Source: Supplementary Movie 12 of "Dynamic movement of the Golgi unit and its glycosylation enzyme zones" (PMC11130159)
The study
The authors use CRISPR/Cas9 to tag glycosylation enzymes at their own genes, so that they are present at endogenous level, and film them in living cells by super-resolution microscopy to see how they are arranged in the Golgi and how they behave.

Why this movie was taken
It repeats in a second human cell line, T47D, the live imaging done in Caco2 cells. The cell carries GALNT6-Halo by knockin (magenta; GALNT6 is an early O-glycosylation enzyme) and expresses transfected mNeonGreen-giantin (green; giantin is a golgin used as a marker of the Golgi rim). No drug treatment is mentioned. Imaging appears to be 3D SCLIM (spinning-disk super-resolution) shown as a rendered volume with axes and a grid; one grid unit is 3.01 µm. Single merged view; the last frame is a tilted, enlarged view. Label: speed x15. Printed clock: 0 at the first frame, 3 min at the last; the frame interval for this movie is not stated.

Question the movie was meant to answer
Where is GALNT6 relative to giantin in living T47D cells, and does its distribution change over time?

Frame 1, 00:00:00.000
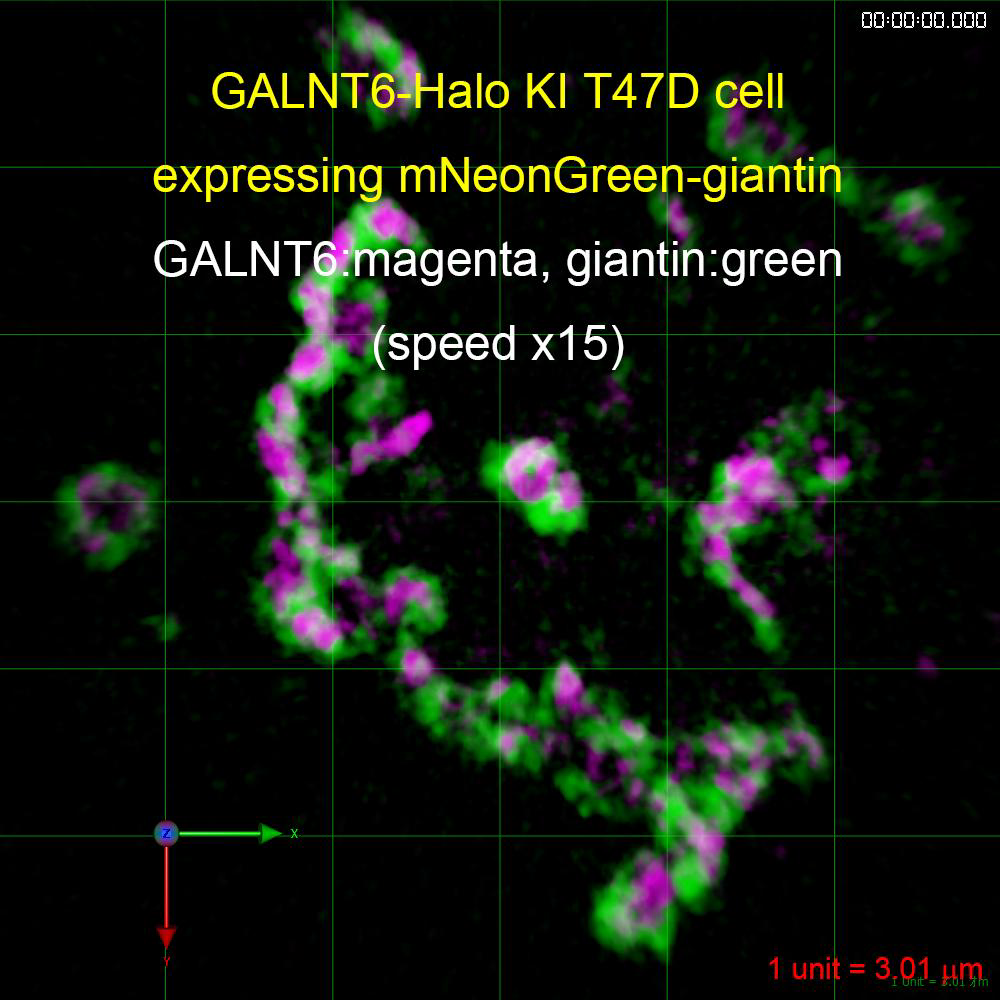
The Golgi of a living T47D breast cancer cell receives newly made proteins from the ER and passes them through stacked cisternae, where membrane-anchored enzymes add sugars. GALNT6 begins mucin-type O-glycosylation by attaching GalNAc to serines and threonines. Giantin, a long coiled-coil golgin, is known from other work to sit on cisternal rims, where it helps tether membranes. Because GALNT6-Halo is made from its own gene, its pattern should approximate the natural one, whereas giantin is added by transfection. The movie asks whether the enzyme fills the giantin-marked membrane evenly or occupies zones within it, and whether those zones persist or rearrange.

At the start, the Golgi forms a long, curved ribbon spanning roughly 13 µm, with several apparently separate elements that may connect outside the rendered volume. GALNT6 is concentrated in patches about half a micrometre across, mostly inside or beside a giantin meshwork. In rounded elements, probably cisternae seen face-on, giantin encloses the enzyme, as expected for a rim marker. The two are not locked together: a short rod in the ribbon's concavity is rich in GALNT6 but poor in giantin, while other stretches show the reverse. The enzyme therefore already looks zoned; one frame cannot show whether the zones are stable.

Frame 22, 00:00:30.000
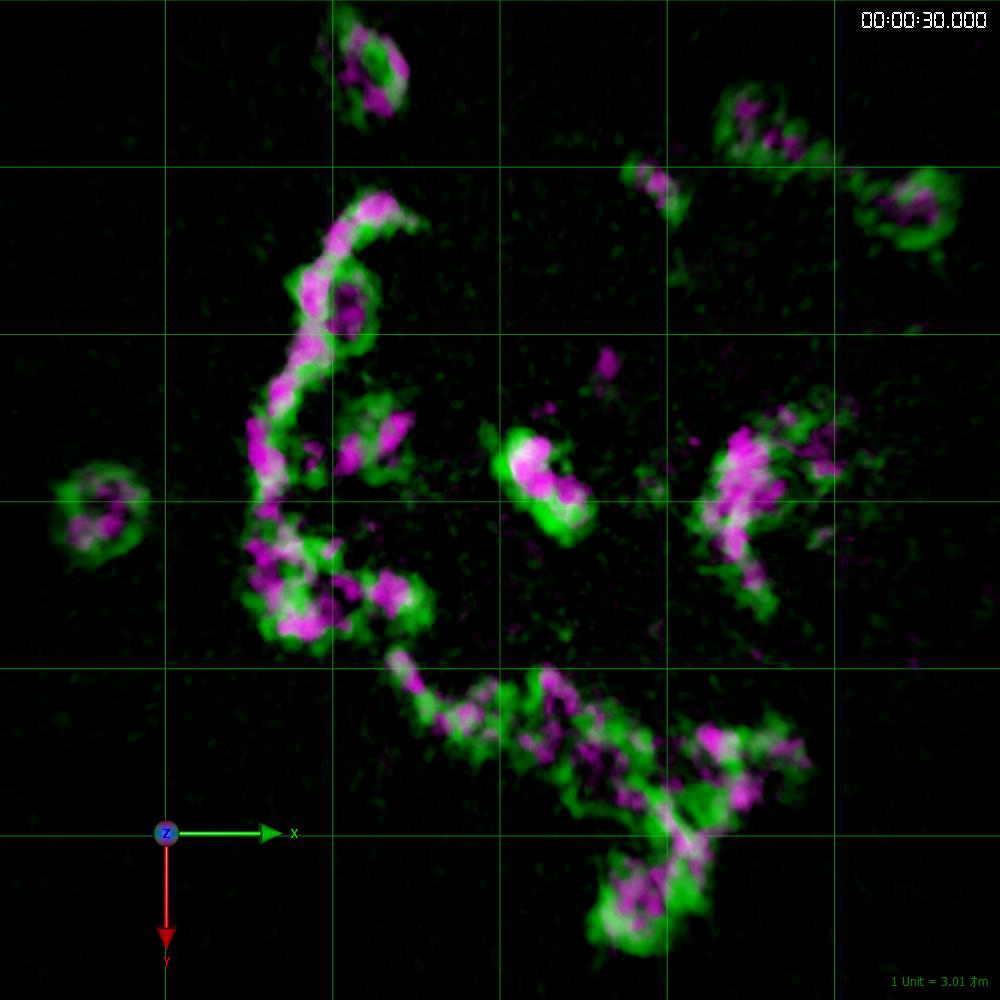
Over 30 s the Golgi keeps its layout while the enzyme zones within it change shape. The ribbon and its satellite elements stay close to their original places, and GALNT6 remains in patches rather than spreading through the giantin-marked membrane. In HeLa cells, bleached Golgi regains mannosidase II by movement through connected membrane, and the enzyme diffuses 2.3 times faster when giantin is depleted (PMC6732663). Enzyme can therefore spread where membranes are continuous, so something probably maintains the zones here: limited membrane continuity, selective retention or continual recycling.

The details are fluid. In the isolated element inside the ribbon's curve, GALNT6 goes from a small ring to a bar flanked by giantin. The enzyme-rich rod, continuous at first, now appears as two patches with giantin around them, so it was probably part of a mixed element rather than a separate giantin-poor compartment. Enzyme moving within the membrane could explain both changes, but so could cisternae bending or tilting. Beside the upper ribbon, giantin still encircles GALNT6, supporting the rim-and-interior arrangement.

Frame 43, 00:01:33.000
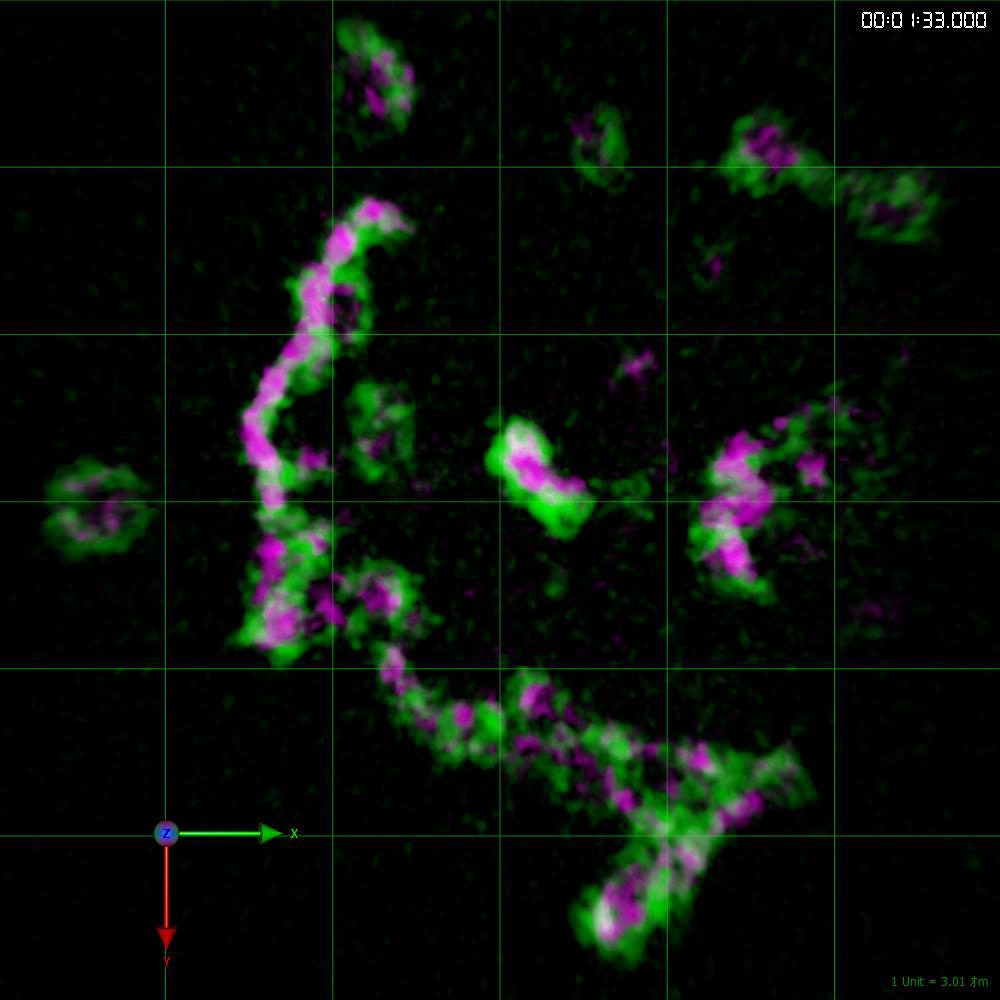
Over this minute the small mixed element in the ribbon's concavity loses nearly nine-tenths of its GALNT6 signal on the side next to the ribbon while keeping its giantin. Its GALNT6 first stretches toward the ribbon, then forms a thin, enzyme-rich bridge at about 1 min, with little giantin along it. The bridge is broken at 1:21, rejoins for a moment at 1:27, and at the end a giantin ring with little GALNT6 faces an enzyme-bearing stub on the ribbon. This looks like a transient tubule moving enzyme between Golgi elements, with giantin probably held back at the rim; in other cells, tubules linking stacks are continually formed and cut (PMC9263219). Delivery into the ribbon is not proven: the stub gains less than half of what the neighbour loses, and the rest could have entered the ribbon or moved in depth. GALNT6 is fading slowly across the whole cell, probably by bleaching, but far too little to explain this local loss.

Elsewhere the enzyme zones keep their identity. The isolated central element retains its GALNT6 core flanked by giantin. A small rod far from the ribbon drifts about 1.5 µm and by 1:21 has become a small giantin ring with weaker GALNT6 inside, probably a mini-stack turning face-on. Zoning therefore persists even as individual zones exchange or reshape.

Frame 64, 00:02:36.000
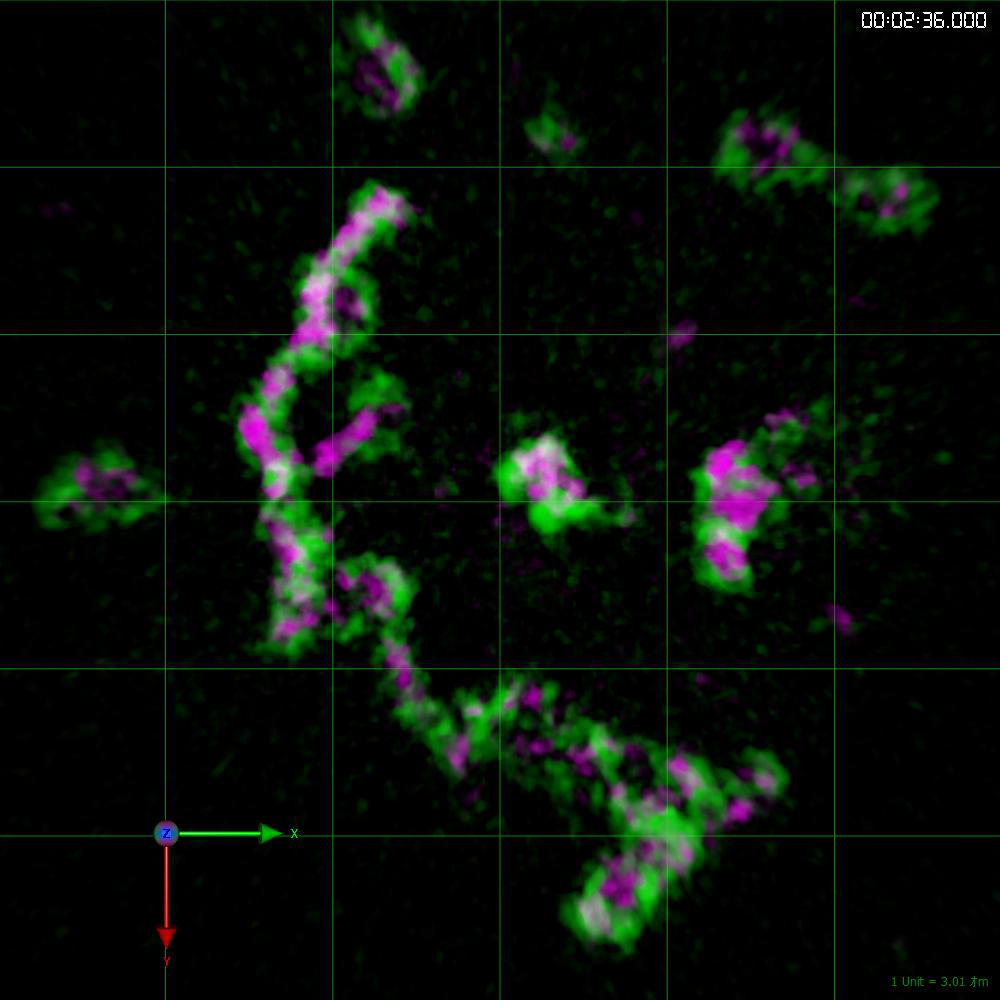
The ribbon and its small neighbour reconnect, and this time the enzyme ends up with the neighbour. The GALNT6-rich stub on the ribbon extends toward the giantin ring, where enzyme reappears by about 2:15. At 2:27 a thin GALNT6 bridge spans them, with little giantin along it; by 2:36 it has parted on the ribbon side, leaving an enzyme rod about 1.5 µm long attached to the giantin-rich element. The neighbour has then regained roughly half of its original GALNT6 signal, although the cell as a whole is fading, so the change is not a brightness drift. Exchange therefore appears to run both ways, probably through transient tubules, although a tilting cisterna could mimic part of it, and membrane continuity is not resolved.

In the isolated central element, the elongated core becomes a compact patch, briefly ring-like, while giantin remains around it, so the enzyme probably rearranges within a persistent compartment. The round element outside the ribbon also changes: from about 2:15 it goes from nearly circular to oval, roughly 1.9 by 1.3 µm, as a disc turning partly edge-on would. A giantin-poor GALNT6 spot beyond the central element drifts about 1 µm in a minute, slow for sustained motor-driven transport; its identity as a carrier is unproven. The zones thus persist as a pattern, not as fixed patches.

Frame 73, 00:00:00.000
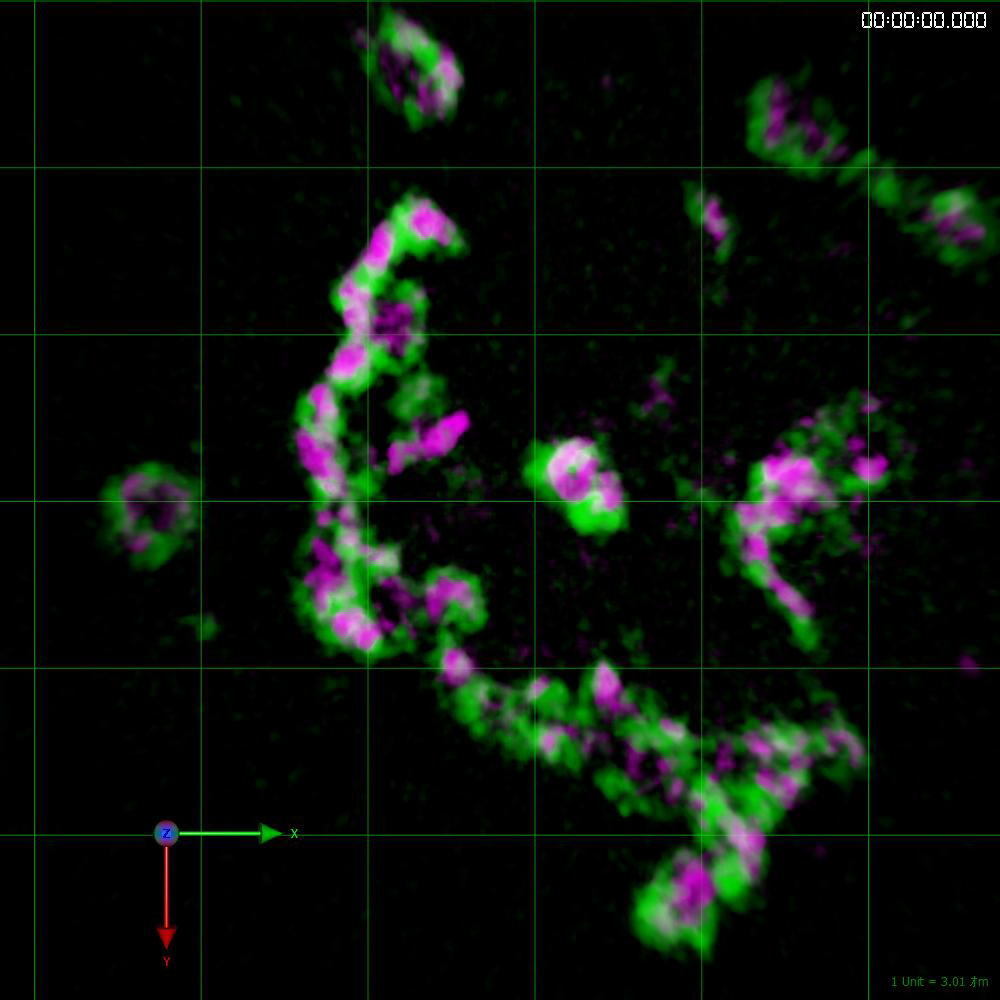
Before the clock returns to zero, the small neighbour makes another apparent connection with the ribbon. Its GALNT6 rod narrows and swings toward the ribbon, and a thin giantin-poor bridge reaches it at about 2:51. At 2:57 the rod still stretches most of the way across; by 3:00 only a faint thread remains, with little enzyme left beside the giantin-rich patch, whose GALNT6 has fallen by more than half since 2:42. Enzyme has probably gone back into the ribbon, which fits repeated two-way exchange, though tilting or movement in depth could also thin the rod.

The current frame is the starting time point shown again, so its restored rod is not a recovery. Its GALNT6 looks brighter because the signal had faded by about 30% over the three minutes (giantin by less), most simply through bleaching. Set against 3:00, it shows what lasted: the ribbon and larger satellites kept their positions, and the central element kept its GALNT6 core within giantin. What changed was finer: the ribbon's hooked end straightened, and the enzyme-rich tail of the far element gave way to a compact body. Over three minutes, Golgi organisation therefore outlasts the shape of any single enzyme zone.

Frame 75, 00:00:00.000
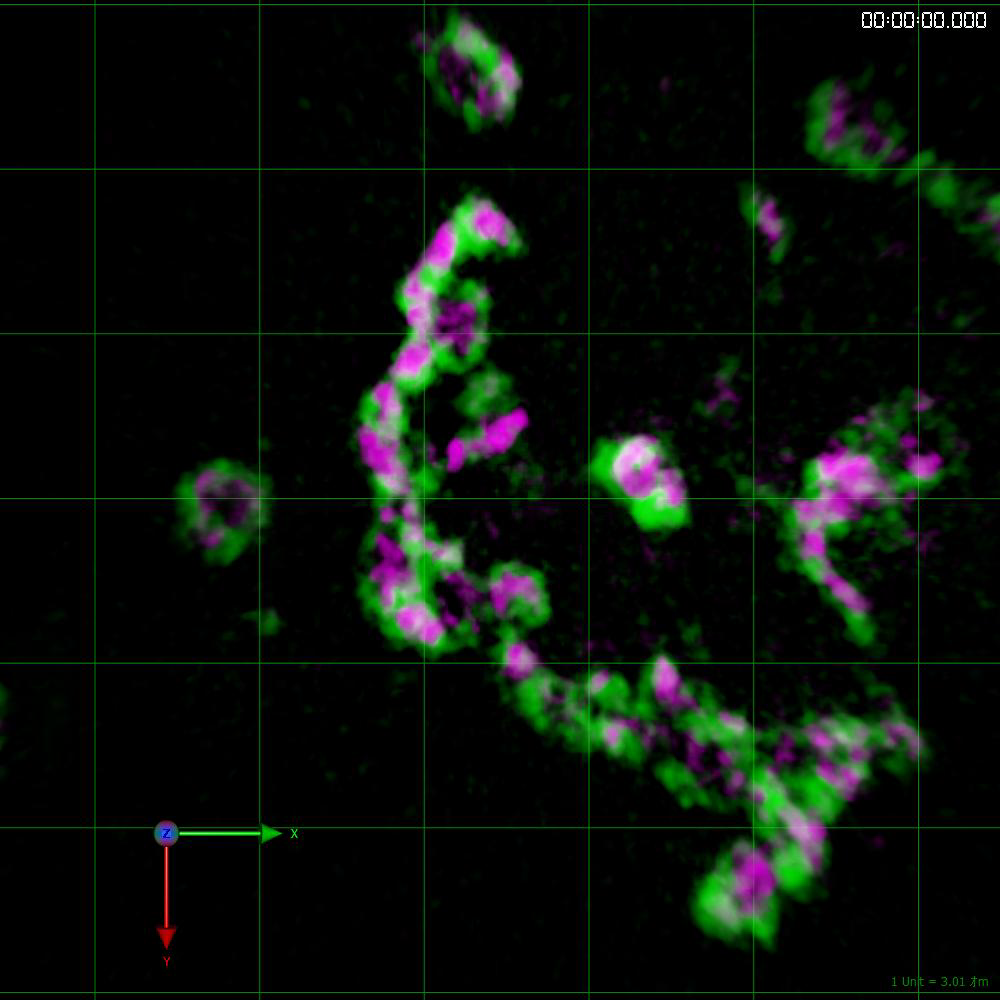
The Golgi has not moved on in time: this is the same starting moment, and only the viewpoint is sliding sideways, so the small differences are not membrane or enzyme movement. GALNT6 still lies inside or beside giantin in the ribbon, and in the central element its small ring keeps giantin on its flanks. The view has not turned, so it does not yet test whether this arrangement holds in depth.

The enzyme-rich rod beside the ribbon is more informative. Its middle now looks fainter, setting a brighter GALNT6 patch at the ribbon end apart from the main piece, although no time has passed. The apparent continuity of so thin a structure therefore depends partly on viewpoint, perhaps because its parts lie at different depths. The bridges seen forming and breaking over time need the same caution: enzyme exchange fits them, but tilting of the element remains a serious alternative.

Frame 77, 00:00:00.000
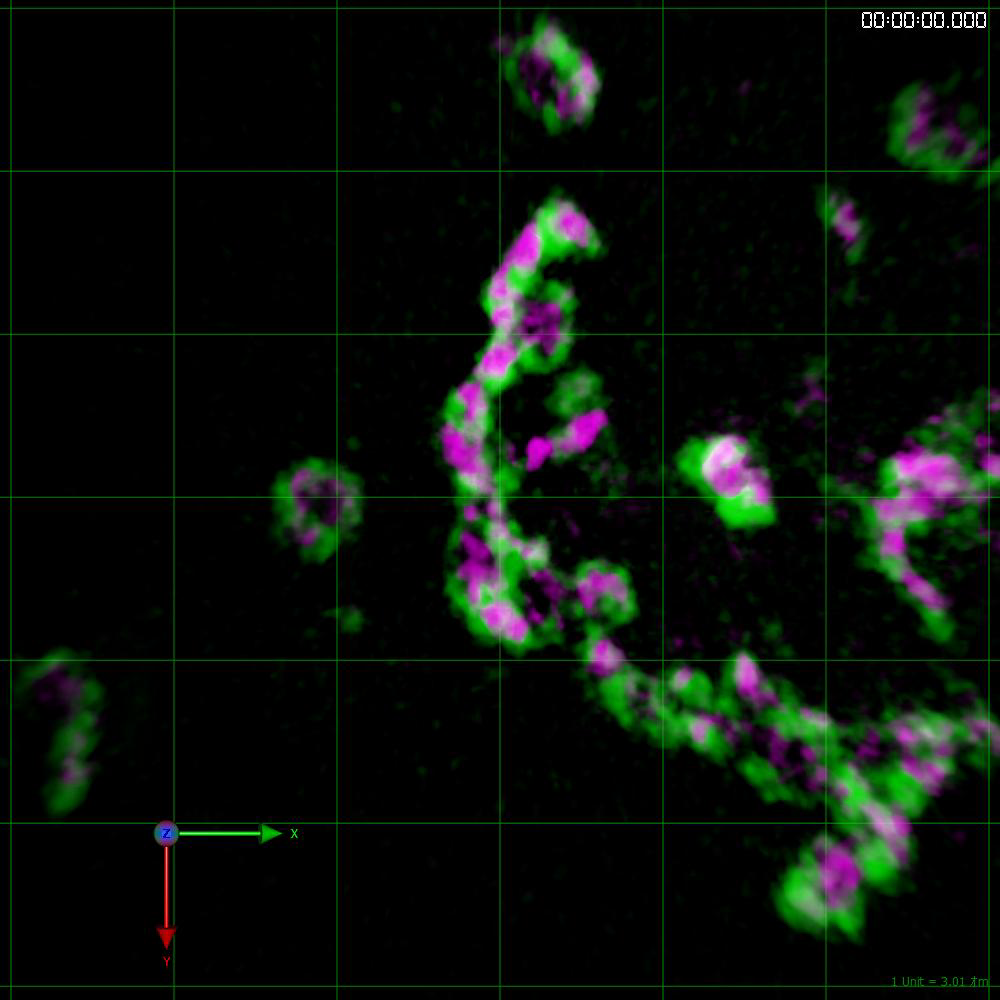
The Golgi is still at its starting moment, so nothing here is membrane or enzyme movement. The viewpoint has mainly shifted sideways, with elements displaced slightly differently, as expected if they lie at different depths.

The shift brings in another Golgi element, about 3 µm long and apparently separate from the ribbon. Giantin runs along it, while weaker GALNT6 is concentrated toward one end with a smaller patch near the other. The uneven enzyme distribution therefore extends beyond the main ribbon, although the element's dimness could reflect depth as well as low enzyme content.

In the central element, the small hole in the GALNT6 ring is now almost closed, while giantin still flanks the enzyme. Since no time has passed, the earlier ring-to-bar and ring-to-patch changes are weaker evidence for rearrangement than they seemed; the larger-scale separation of GALNT6 and giantin is the sturdier finding.

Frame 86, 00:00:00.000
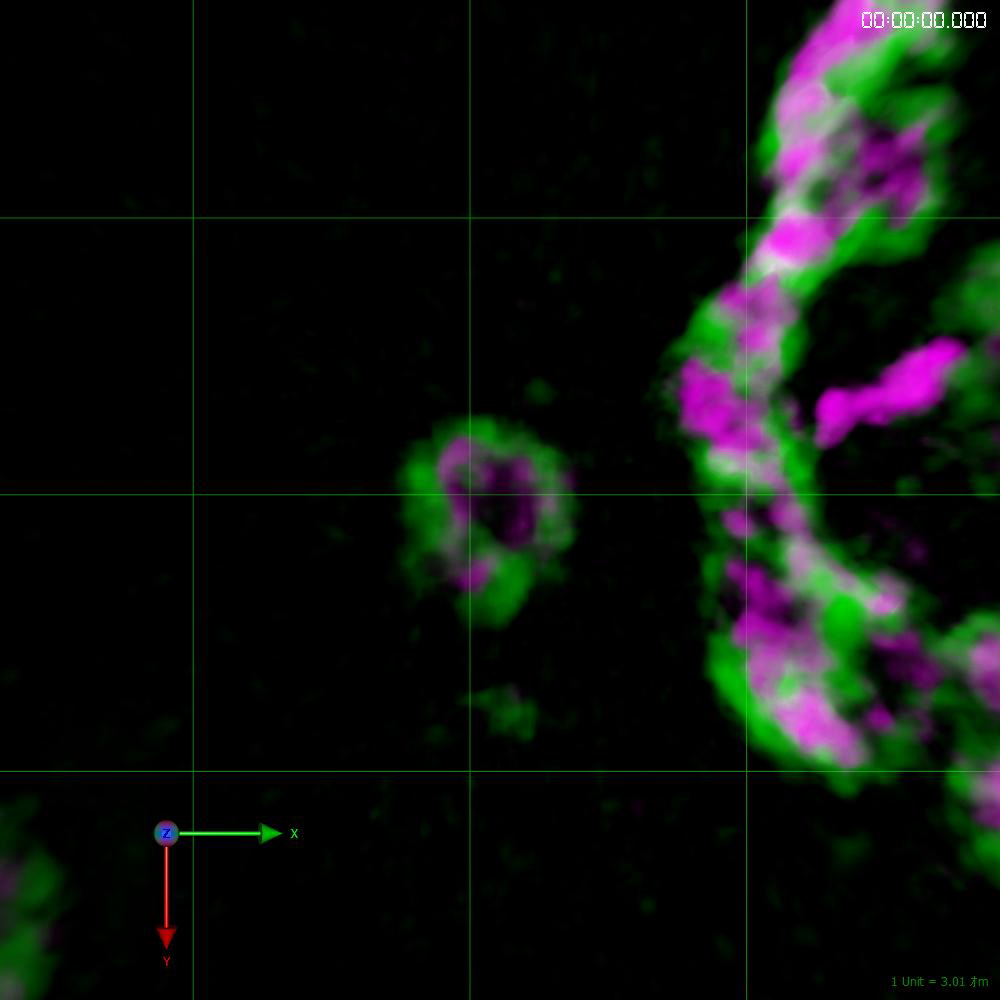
The Golgi is still at its starting moment. The view only closes in on the ribbon and the round element outside its curve, so it adds detail about arrangement, not movement.

That round element shows the zoning most clearly: giantin forms a ring nearly 2 µm across, and GALNT6 lies just inside it as a thinner, patchy ring around a centre poor in both. This is what a cisterna seen face-on would give, with the golgin at the rim and the enzyme inward. The empty middle could be a fenestration, a cup-shaped cisterna, or a central region that holds little of either protein. In the ribbon, GALNT6 patches are likewise bordered by giantin, often along both edges.

The enzyme-rich rod now looks continuous, about 1.7 µm long, with a gap before the ribbon. Its faint middle in the previous views therefore probably reflected viewing angle rather than a division into two pieces.

